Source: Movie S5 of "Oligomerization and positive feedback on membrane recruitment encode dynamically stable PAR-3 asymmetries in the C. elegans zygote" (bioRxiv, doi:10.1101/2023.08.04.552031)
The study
The authors use single-molecule imaging, particle tracking, genetic perturbation and modelling to study how PAR-3 binds the membrane, assembles into oligomers and leaves again in the one-cell embryo.

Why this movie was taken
It is part of the measurements of single-molecule binding, release and short-term mobility during maintenance phase (mitosis). Left panel: control embryo; right panel: par-1(RNAi) embryo, depleted of the polarity kinase PAR-1. Both express transgenic PAR-3::GFP; the main text identifies it as a variant with two point mutations (V80D, D138K) that disrupt self-oligomerization, with endogenous PAR-3 also present. Bright spots are GFP-tagged molecules at the cell surface, seen by near-TIRF at high laser power after a pre-exposure that lowers the density of labelled molecules. Streaming acquisition, 20 frames per second (50 ms exposures); the printed clock runs from 0 to 14 s; playback 1.5 times real speed. No scale bar; the embryos' orientation is not stated for the movie.

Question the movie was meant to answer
Where and how often do single PAR-3 molecules appear at the membrane, how long do they stay and how do they move, in control and PAR-1-depleted embryos?

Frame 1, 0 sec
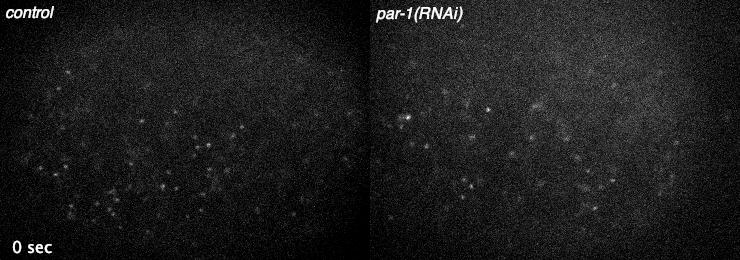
The one-cell worm embryo keeps its two ends different by holding PAR-3, with PAR-6 and the kinase PKC-3, on the anterior membrane, while PAR-1 and PAR-2 occupy the posterior. PAR-3 normally self-assembles through its N-terminal domain, and oligomers are thought to hold the membrane more firmly and diffuse less than monomers [PMC10238861]. PAR-1 phosphorylates PAR-3 and opposes its posterior cortical accumulation [PMC6451319]. The GFP-tagged variant here cannot self-oligomerize properly, so its behaviour should mainly report how single PAR-3 molecules bind and leave, and whether PAR-1 changes that. Unlabelled endogenous PAR-3 still forms the embryo's own domain.

At this moment both embryos, in mitosis, hold a sparse set of membrane-associated molecules, visible as separate faint points because most of the label has been bleached. In the control they are denser along one long side of the imaged surface and sparser toward the other. That gradient runs mostly across the embryo's apparent short axis, so it may reflect uneven contact with the coverslip or uneven illumination rather than anterior-posterior polarity. In the PAR-1-depleted embryo they are also scattered unevenly, so one frame shows no clear difference. A few brighter points there could be molecules lying close together or residual assemblies. The diffuse haze probably includes fast-moving cytoplasmic protein and autofluorescence. Dwell time and mobility need later frames.

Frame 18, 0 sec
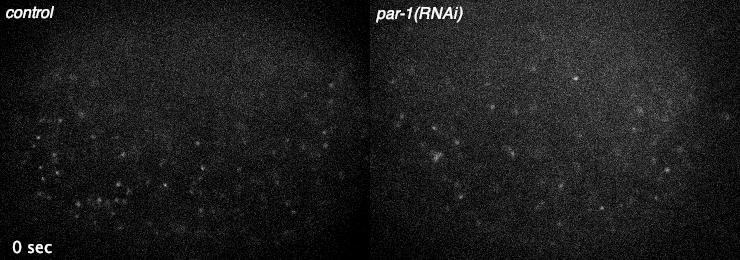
Single PAR-3 molecules are exchanging between membrane and cytoplasm on a subsecond scale in both embryos: within less than one second, most points have been replaced by others elsewhere. A minority stay. In the PAR-1-depleted embryo, one molecule holds almost the same position throughout while two neighbours vanish, and another appears partway through and then stays put. The control also has several nearly stationary molecules among short-lived ones, so holding on does not require losing PAR-1.

This mixture suggests a weak, brief membrane contact for many molecules and a firmer hold for some, perhaps through endogenous PAR-3 clusters or other cortical partners. The softer, smeared points are probably molecules diffusing appreciably during the exposure. Disappearance can mean release, but also bleaching at this laser power. Control molecules also reach both ends of the imaged surface and its sparse side. Comparing the two genotypes needs many tracks.

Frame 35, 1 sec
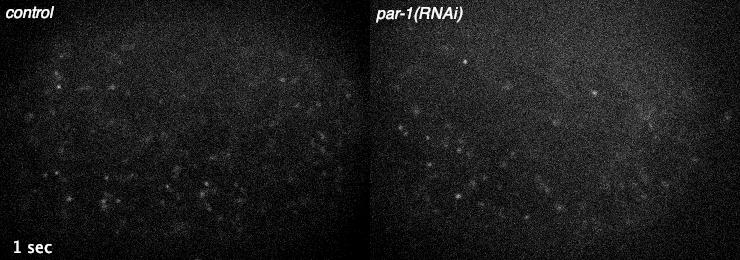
Single PAR-3 molecules keep landing and leaving, and a few hold on for about half a second or more in both embryos. In the PAR-1-depleted embryo, a bright molecule present at the start stays nearly fixed and then disappears abruptly, without gradual dimming. That fits the loss of one fluorophore, by release or bleaching. Meanwhile another molecule appears elsewhere and remains almost stationary to the end of the interval. One control molecule, on the more populated part of its surface, behaves the same way.

Most other points blur, shift or vanish quickly, probably because they bind only weakly and diffuse within the membrane. The fixed minority may be tethered to unlabelled PAR-3 assemblies or to cortical partners, but this label cannot tell which. Neither surface visibly empties, so new arrivals, presumably from the cytoplasm, roughly balance losses. So few tracks show no clear PAR-1 effect on dwell time.

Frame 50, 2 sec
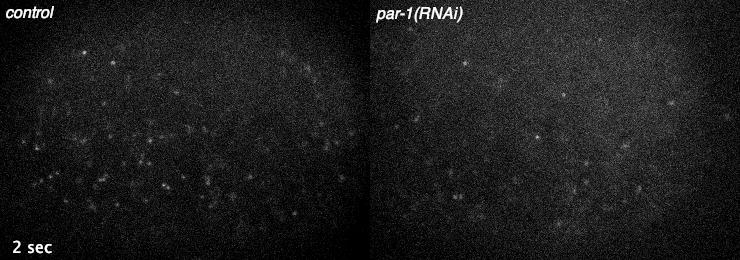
Some PAR-3 molecules now hold the membrane for the whole interval, most of a second, while others come and go within a few exposures. In the PAR-1-depleted embryo, one molecule already bound at the start barely moves and is still there at the end. It dims and brightens on the way, perhaps through fluorophore blinking or small shifts in height. Well away from it, two closely spaced molecules also keep their positions once resolved, and another lands midway and stays. By contrast, one of the brightest arrivals is soon gone, so brightness does not predict dwell.

The control shows the same behaviour: at least five dimmer molecules hold their places to the end, most of them on its crowded side, while others are lost. Such stillness suggests tethering beyond simple lipid contact, which would allow diffusion; unlabelled PAR-3 assemblies remain a guess. Because bleaching also ends tracks, visible dwells are minimum binding times. Control molecules look more numerous, but differing label density could explain that.

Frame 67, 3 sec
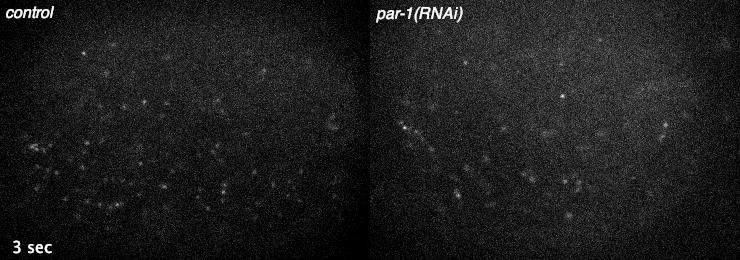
A few PAR-3 molecules in both embryos are now bound at almost fixed positions throughout the interval, about 0.85 second, while most others have been replaced. The control has one such molecule in its sparsely populated region, while its bright neighbour fades out early, and at least five more on its crowded side. The PAR-1-depleted embryo has three. Firm binding therefore occurs with PAR-1 present, both inside and outside the crowded part of the control surface, and these tallies show no PAR-1 effect. A faint, perfectly fixed point in the depleted embryo is sharper than any other spot, so it is probably a camera defect rather than PAR-3.

In the PAR-1-depleted embryo, another molecule lands partway through and holds, as one of the brightest earlier molecules disappears. Landing and loss are thus independent, single-molecule events. In the control, several molecules stay close together near one edge of the imaged surface for the second half of the interval. They may share an unlabelled PAR-3 assembly or cortical site, although chance crowding is possible where binding is dense.

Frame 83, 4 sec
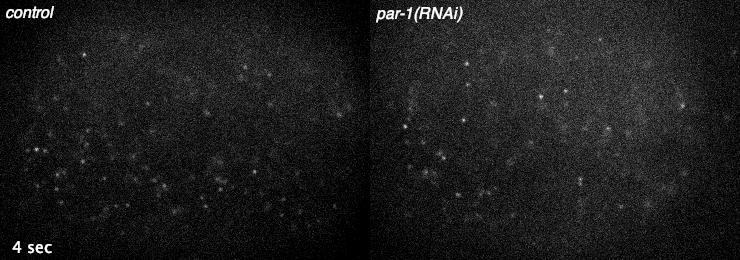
Firmly bound PAR-3 molecules now outlast repeated turnover around them, and some of the holding is slow movement rather than complete arrest. In the PAR-1-depleted embryo, a bright molecule persists through the interval but creeps a short distance, while another bound molecule hardly shifts. Because these neighbours do not move together, drift of the whole embryo is unlikely; slow diffusion, or a tether moving with the cortex, would fit.

The second molecule brightens briefly and then dims in place, perhaps as another labelled molecule lands beside it and leaves. It has now been bound for about 3 seconds, and a third held molecule for about as long, so a firm hold outlasts the typical visit many times over. A molecule farther away is bright for only a few exposures and then disappears.

The control matches this with several molecules that hold throughout, some still and some creeping slightly. The one in its sparse region has been in place for almost 2 seconds, and its edge site remains occupied. Arrivals still replace losses in both embryos.

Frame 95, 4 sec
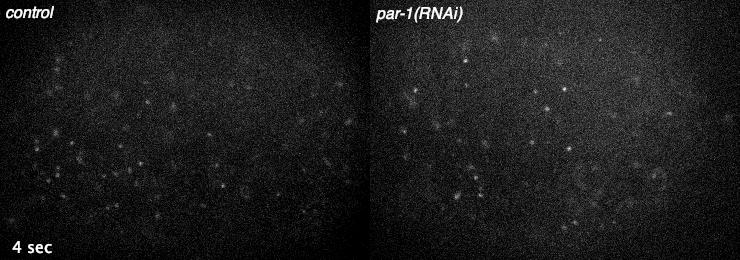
PAR-3 molecules continue to split into long-held and rapidly exchanged populations in both embryos. In the PAR-1-depleted embryo, at least four hold throughout this roughly half-second interval: one stays almost fixed, others creep slightly, and one covers more ground than its neighbour before dimming. Such unequal movement again argues against embryo drift and fits individual tethers with some slack, or slow diffusion.

Another molecule there stays bright for most of the interval, then vanishes between closely spaced frames, as expected for single-fluorophore release or bleaching. A new one lands midway and holds. One site loses its signal, regains it briefly and loses it again; blinking or a second molecule landing nearby could explain this. Two bright neighbours last only a few exposures.

The control also keeps at least two molecules throughout, one in its sparse region, where another lets go or bleaches midway. Long holding therefore still needs neither dense binding nor PAR-1 loss, and these few tracks cannot rank the genotypes.

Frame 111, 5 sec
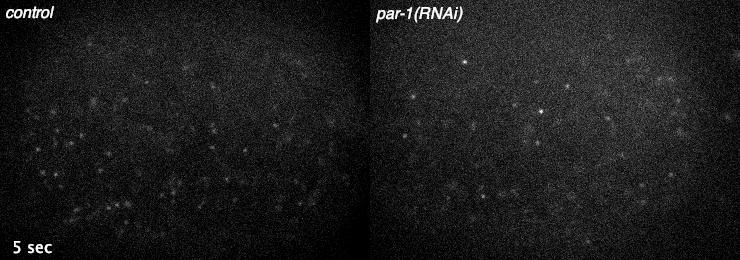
Both embryos now show a clearly long-held set of PAR-3 molecules, with rapid exchange around it. In each, about six molecules stay bound through most or all of this roughly 0.8-second interval. The control's includes a close pair that keeps its spacing, and its edge site stays occupied, so firm binding is no rarer with PAR-1 present.

In the PAR-1-depleted embryo, one of the brightest molecules is almost fixed. It is the one that landed at about 1 second, so it has now held for about 4.5 seconds without visible interruption, far longer than the quarter-second visits around it. Two others creep in opposing directions; one of them moves early and then stops. Whole-embryo drift or uniform cortical flow cannot produce opposing steps; slow diffusion or locally moving tethers could.

Losses remain independent: of two neighbours holding still there, one disappears at the end and the other stays. A control molecule likewise vanishes midway without first moving off. Either could be release or bleaching. Since the variant self-oligomerizes poorly, these long holds probably involve endogenous PAR-3 or other membrane contacts.

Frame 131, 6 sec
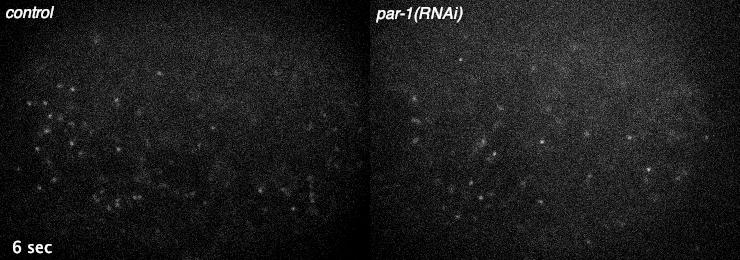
PAR-3 molecules that already hold the membrane are now showing that the hold itself can vary: some stay rigid, others give a little or end. In the PAR-1-depleted embryo, one clear molecule is nearly fixed through this interval of a second, and another creeps sideways and then stops. A third, close to the creeping one, starts as one of the brightest, dims to a fainter and softer spot, and is gone by the last few exposures. A loosening tether that lets it diffuse, or blinking before bleaching, would look like this. The molecule held since about 1 second also loses much of its brightness near the end and begins to flicker, after more than 5 seconds in place. By contrast, two equally bright arrivals there are gone within about 0.2 second.

The control matches this pattern. One molecule in its sparse region stays put throughout, others land midway and hold to the end, and the edge site remains occupied, probably by a local partner or unlabelled PAR-3. Binding is therefore still being renewed, and with PAR-1 present new arrivals can anchor firmly.

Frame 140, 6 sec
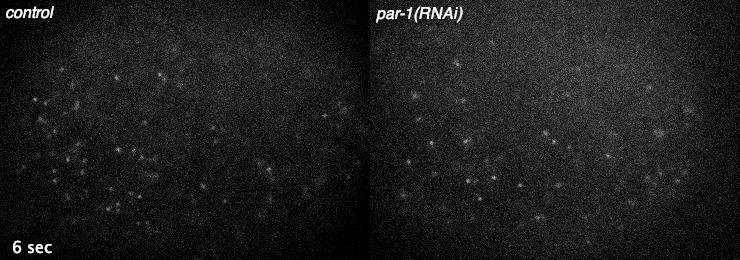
Several PAR-3 molecules in the PAR-1-depleted embryo stay bound through this roughly 0.4-second interval, and one changes from holding to moving. It barely shifts for most of the interval, then steps sideways, while a neighbour that landed beside it early on keeps its place. That could be a tether giving way briefly or a switch to another local contact; embryo drift would have carried both.

Another molecule creeps steadily in one direction, consistent with slow diffusion or local cortical movement, while one below it is almost fixed. A third site brightens and stretches for about one exposure, then looks like a single point again, probably because a mobile molecule passed or landed nearby. A new molecule also lands midway and holds.

The control keeps at least two molecules nearly motionless throughout, and another brightens shortly before vanishing. Such stable binding again needs no PAR-1 loss, and the interval is too short to compare dwell times.

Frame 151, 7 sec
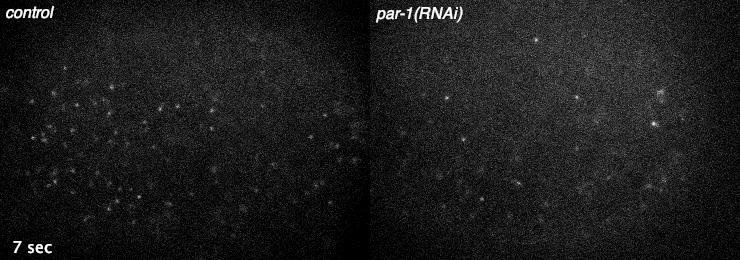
In the PAR-1-depleted embryo, PAR-3 molecules are lost a little faster than new ones anchor over this roughly half-second interval, so fewer distinct points remain on its lower-density surface. The control stays about as populated. With counts this small, chance, bleaching or a slight shift in height could explain the difference, and balance need not hold every half second.

The losses are selective by molecule, not place. In the depleted embryo three molecules hold nearly still throughout, while two others that had also held let go or bleached in the second half.

New anchoring continues there too. One molecule lands early and stays fixed. At another site a point gives way to a smear and then to a sharp, stationary point, perhaps a diffusing molecule being caught, or one replacing another. A very bright arrival, by contrast, is gone within about 0.2 second.

The control keeps at least two molecules motionless, one in its sparse region, so firm binding again does not need PAR-1 loss.

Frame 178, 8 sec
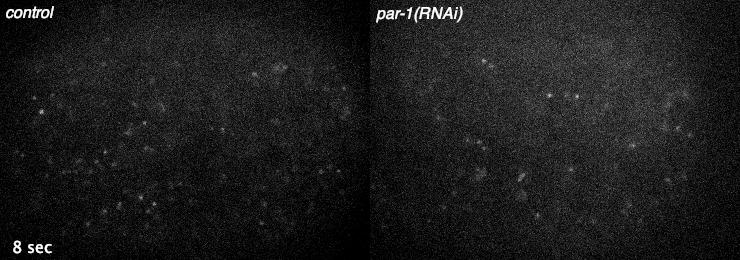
PAR-3 in both embryos again separates into anchored molecules and rapidly exchanging ones, and several anchors last for the whole of this roughly 1.35-second interval. In the PAR-1-depleted embryo, the fall in distinct points continues at first, to little more than half its usual number near the 8-second mark, and then recovers to near average within about half a second. The control shows no such dip. Fewer arrivals by chance or a brief change in contact with the coverslip could explain it; the quick recovery argues against lasting loss of binding.

Through the dip, one molecule there holds almost its position while its brightest companions come and go within about a quarter second. Another, bound for more than 2 seconds in all, holds until near the end, when its signal stretches into a short streak beside a diffuse patch. That could mean a loosening tether or a second, mobile molecule arriving there. Anchoring continues too: a molecule lands before mid-interval, stays nearly fixed for over half a second and then dims.

In the control, a bound molecule on the populated side persists throughout, and one landing beside it early also stays. Their steady spacing fits separate firm contacts or a shared, unlabelled PAR-3 assembly. Long holds therefore occur with PAR-1 present, although bleaching still makes every visible dwell a minimum.

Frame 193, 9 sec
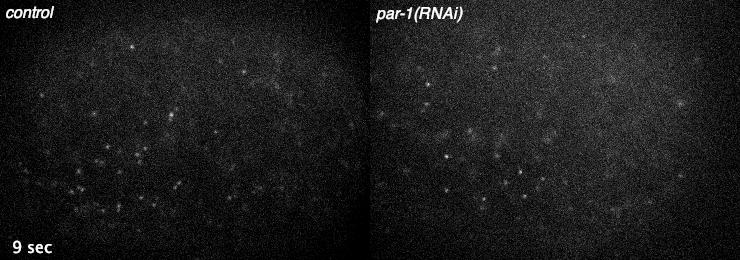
Single PAR-3 molecules are still being newly anchored in both embryos, and in the PAR-1-depleted one capture looks to take two steps. A molecule appears there early as a blurred patch, sharpens within about 0.1 second, then stays bright and barely creeps to the end, probably by landing weakly, diffusing, then catching a firmer hold. One mobile molecule replaced by another could look the same.

Where the bound molecule streaked last time, a sharp point is now almost motionless, so that was probably a brief excursion or passing neighbour rather than lasting release. It dims once and recovers, as blinking would. A third molecule nearby jitters around one position, and a close pair farther off holds from early on. Two equally bright neighbours are lost separately, one well before the other.

In the control, two neighbouring molecules on the populated side keep their positions throughout, probably the pair seen before. If so, their hold is well over a second with PAR-1 present. Another lands, stays still and fades within about half a second.

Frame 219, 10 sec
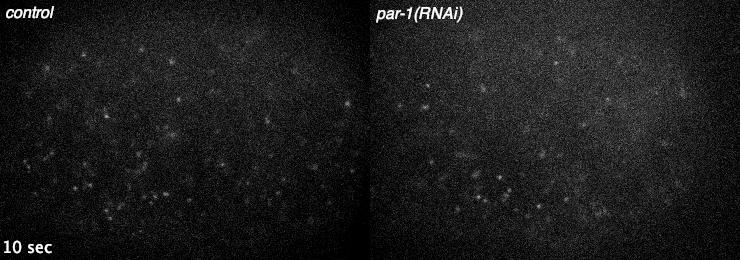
In the PAR-1-depleted embryo, PAR-3 holds one small patch of membrane for this whole roughly 1.3-second interval while most of the surface exchanges its molecules. One molecule there stays almost fixed, occasionally with a second beside it. Just below, a close pair appears early and keeps its spacing for about half a second or more, before ending as one elongated spot. Such repeated occupancy could mean a shared anchor, perhaps an unlabelled PAR-3 assembly, or chance landing near a long-held molecule.

Elsewhere there, a site remains occupied throughout and gains a neighbour at the end. Two bright molecules are lost early, within about 0.5 second, and bright arrivals farther away last only briefly.

The control's brightest bound molecule keeps its position for about 0.9 second, then disappears, by release or bleaching. Two nearby control molecules hold together midway before one is lost, and another neighbouring pair persists to the end. Close, stable neighbours therefore occur with PAR-1 present too, and these few cases cannot rank dwell times.

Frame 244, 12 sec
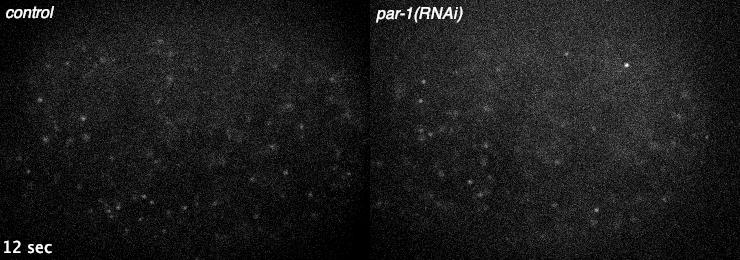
PAR-3 still occupies the small patch of repeated occupancy in the PAR-1-depleted embryo, now as two neighbours that stay bound near one end of the surface from start to finish. They have been in place since about 9 seconds, so their holds now reach roughly 3 seconds. The lower one creeps slightly and is briefly lost once, and the upper one is missing for a few exposures near the end, then reappears in place. Blinking, or a new molecule landing at the same site, would explain such gaps. The control matches this with molecules that barely move throughout, one of them already held for about 6 seconds, so long holds do not require PAR-1 loss.

Elsewhere in the depleted embryo, a separate site that had just gained neighbours loses its brightest molecules within about 0.4 second. Crowding therefore need not mark a lasting anchor.

A new capture again looks two-step there: a smeared signal gives way to a sharp point that creeps and becomes the brightest of all. It could be a mobile molecule slowing as it gains a firmer contact, or a replacement. The brightening could mean a second labelled molecule or closer approach to the coverslip.

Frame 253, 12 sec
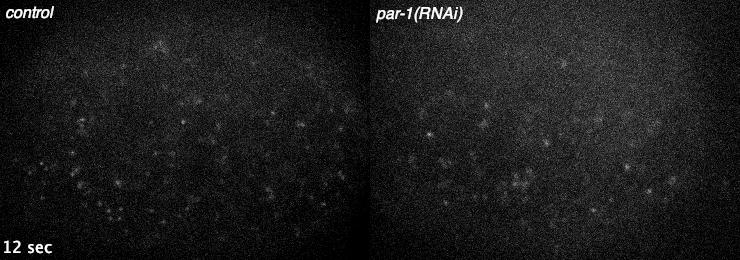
PAR-3 losses in the PAR-1-depleted embryo now include some of its firmest holds, though others persist through this roughly 0.4-second interval. The two neighbours that lasted through the previous interval go separately: the lower one disappears by mid-interval, while the upper one dims in place and is gone by the end. The molecule that had become the brightest creeps a little further, flickers and is lost in the second half. A strong signal therefore did not mean a lasting anchor; release or bleaching could end each track.

One molecule there stays almost fixed throughout and another creeps only slightly. A newcomer lands midway and barely moves, yet disappears within about 0.2 second, so stillness alone does not mark a long hold; it may have touched a tether only briefly.

In the control, two well-separated molecules hold throughout. One brightens sharply and then dims without leaving, perhaps through blinking or a second molecule visiting its site. Firm holding again occurs with PAR-1 present.

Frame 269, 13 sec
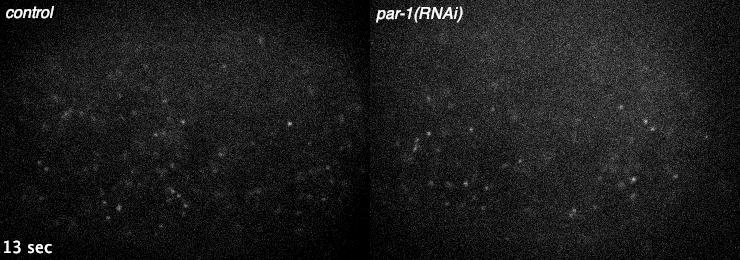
PAR-3 shows both immobile and slow-moving holds in the control through this roughly 0.8-second interval. One molecule near the middle of the surface stays fixed throughout, while a neighbour in the sparser region appears to creep steadily in one direction, ending brighter. A slow tether or membrane diffusion fits this better than embryo drift, which would have moved both. Another control molecule becomes sharp early and holds one position for about 0.4 second, but its brightness swings strongly, probably through blinking. It is then missing, while a softer spot lies a short distance away: perhaps the same molecule released to diffuse, perhaps a different one.

In the PAR-1-depleted embryo, one molecule also remains fixed throughout as neighbours crowd around it and disappear, so a stable hold does not retain whatever lands nearby. Another lands early, stays still for about half a second and is then lost. Two bright late arrivals hold for a few exposures, and one apparently shifts, or is replaced, by the end. The genotypes again overlap in behaviour.

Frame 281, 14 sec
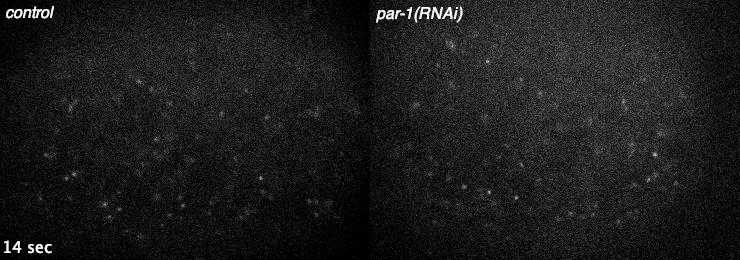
PAR-3 is still exchanging in both embryos, and one of its firmest holds in the PAR-1-depleted embryo appears to loosen. A molecule there shifts slightly early on, then stays almost fixed and becomes very bright over this roughly 0.6-second interval. At the end it turns faint and smeared, as expected if it starts diffusing before release, although blinking with another molecule passing by would look similar. A second molecule lands nearby, barely moves for about 0.3 second and is lost without drifting off, while a third, farther away, holds almost to the same spot throughout.

In the control, a newcomer anchors in the sparser region and stays fixed for about 0.4 second, to the end. Two neighbours on the populated side largely keep their places, but one of the brightest early molecules is gone within about 0.1 second.

Brief visits and firm holds thus coexist in both embryos. Any PAR-1 effect on binding rate or dwell must come from many tracks, corrected for bleaching.

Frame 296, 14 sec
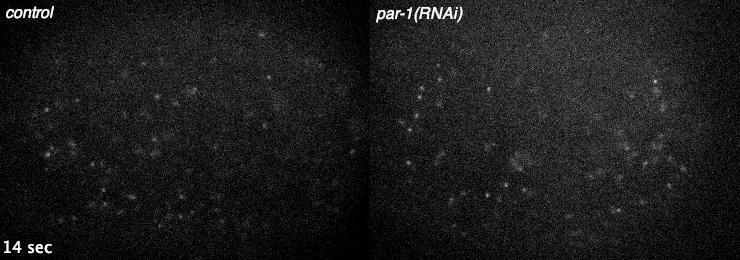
In the PAR-1-depleted embryo, PAR-3 keeps both stationary and creeping holds through this roughly 0.7-second interval. One molecule on the populated side barely moves throughout. Nearer the other end, two bright neighbours creep in roughly the same direction. One is lost after about 0.4 second. The other creeps on, then dims, with a point farther off at the end: a larger step by the same molecule, or a replacement. Because the distant molecule stays still, whole-embryo drift is unlikely; local cortical movement or independent slow diffusion could explain it.

Near one edge there, a molecule lands early and holds almost in place. By the end several others have gathered around it, perhaps on a shared cortical partner, though chance arrivals are equally possible.

In the control, one molecule keeps nearly its position throughout and the edge site remains occupied, while a still molecule in the sparser region is lost within about 0.4 second. Firm holding thus again occurs with PAR-1 present.

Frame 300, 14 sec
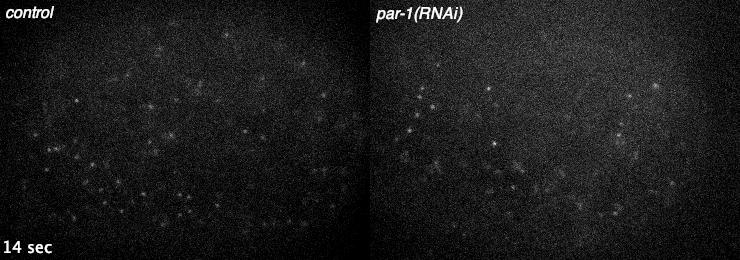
Over this roughly 0.2-second interval, PAR-3's firm holds mostly persist while other molecules turn over. Near one edge of the PAR-1-depleted embryo, four molecules keep their spacing throughout. They stand as separate points, so individual attachments to the cortex are likelier than the single shared partner I suggested last time. Another nearby is lost in the second half.

Farther in, one molecule dims for one exposure and recovers exactly in place, as blinking would. One that sharpens early just beyond it also stays fixed. Two neighbours vanish together, perhaps by coincidence, since others beside them remain. On the opposite side, a bound molecule stays still, then shifts slightly while others nearby do not, and a smeared signal sharpens into a point, again fitting slowing and capture or a replacement.

The control keeps at least one molecule motionless and anchors another in its sparser region, as a bright one there disappears. Both genotypes still mix brief and firm binding, and so short an interval cannot reveal differing dwell times.

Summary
PAR-3 reaches the zygote membrane from the cytoplasm, binds and leaves. In other work, oligomerization is thought to strengthen its membrane hold and slow its diffusion [PMC10238861], and PAR-1 phosphorylates PAR-3 and opposes its posterior accumulation [PMC6451319]. This variant oligomerizes poorly, so it should mainly report single-molecule binding, although unlabelled endogenous PAR-3 may help.

From 0 to 14 s, most molecules in both embryos appeared and disappeared within a fraction of a second, many as blurred, probably diffusing points. Tracks followed for at least three exposures lasted a median of about 0.25 s. A minority held nearly still or crept slowly for seconds: one in the depleted embryo lasted about 6 s (1 to 7 s), and one in the control also about 6 s (6 to 12 s). Losses were individual and often abrupt, through release or bleaching. Visible points averaged about 62 per frame in the control and 37 in the depleted embryo with no steady decline, so arrivals balanced losses. A dip in the depleted embryo, to little more than half its usual number of bright points near 8 s, recovered within about half a second.

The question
Partly answered. Single PAR-3 molecules land across much of both imaged surfaces, including sparse regions (0, 4, 7, 12 and 14 s). In both embryos about 59% of points lie in the same half along the apparent long axis; the same count on endogenous PAR-3 in a companion movie finds about 77%, so this variant looks less polarized. A stronger gradient across the short axis may come from coverslip contact or illumination.

Most visits are subsecond. Of the tracks, about 18% (control) and 21% (depleted) last at least 0.5 s, about 7% in each at least 1 s, and about 2% in each at least 2 s; in the endogenous movie about 22% pass 1 s. Movement ranges from near-fixed through slow creep (4, 5 and 13 s) to probable fast diffusion.

The movie does not establish how often molecules bind, or any PAR-1 effect on binding, dwell or mobility. The visible dwell distributions overlap closely, but there is one embryo per condition, label density may differ, orientation is unstated, and bleaching, blinking and mislinking of neighbours distort tracks. The control's extra points are therefore not evidence of more frequent binding.

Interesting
1. Multi-second holds by an oligomerization-impaired variant. Endogenous PAR-3 assemblies, residual self-association or other partners could tether it. The holds are clear; their cause is unknown. Repeat without endogenous PAR-3, or label it in a second colour, and vary laser exposure to separate bleaching from release.

2. Possible two-step capture. Smeared signals gave way to nearly fixed points in the depleted embryo (9, 12 and 14 s), suggesting weak landing, diffusion, then tethering. Confidence is low, because one molecule replacing another looks the same. Faster imaging at lower density with a brighter dye, plus state-switching track analysis, could test this.

3. Unequal creeping. In both embryos some bound molecules moved while others stayed fixed (5 and 13 s). One in the depleted embryo shifted about two spot widths in about 3 s (3 to 6 s), while the embryo itself did not drift. They could be loosely tethered, slowly diffusing or carried by local cortex. I am fairly sure of the movement, not its cause. Track PAR-3 alongside cortical actin, then perturb actin or myosin.

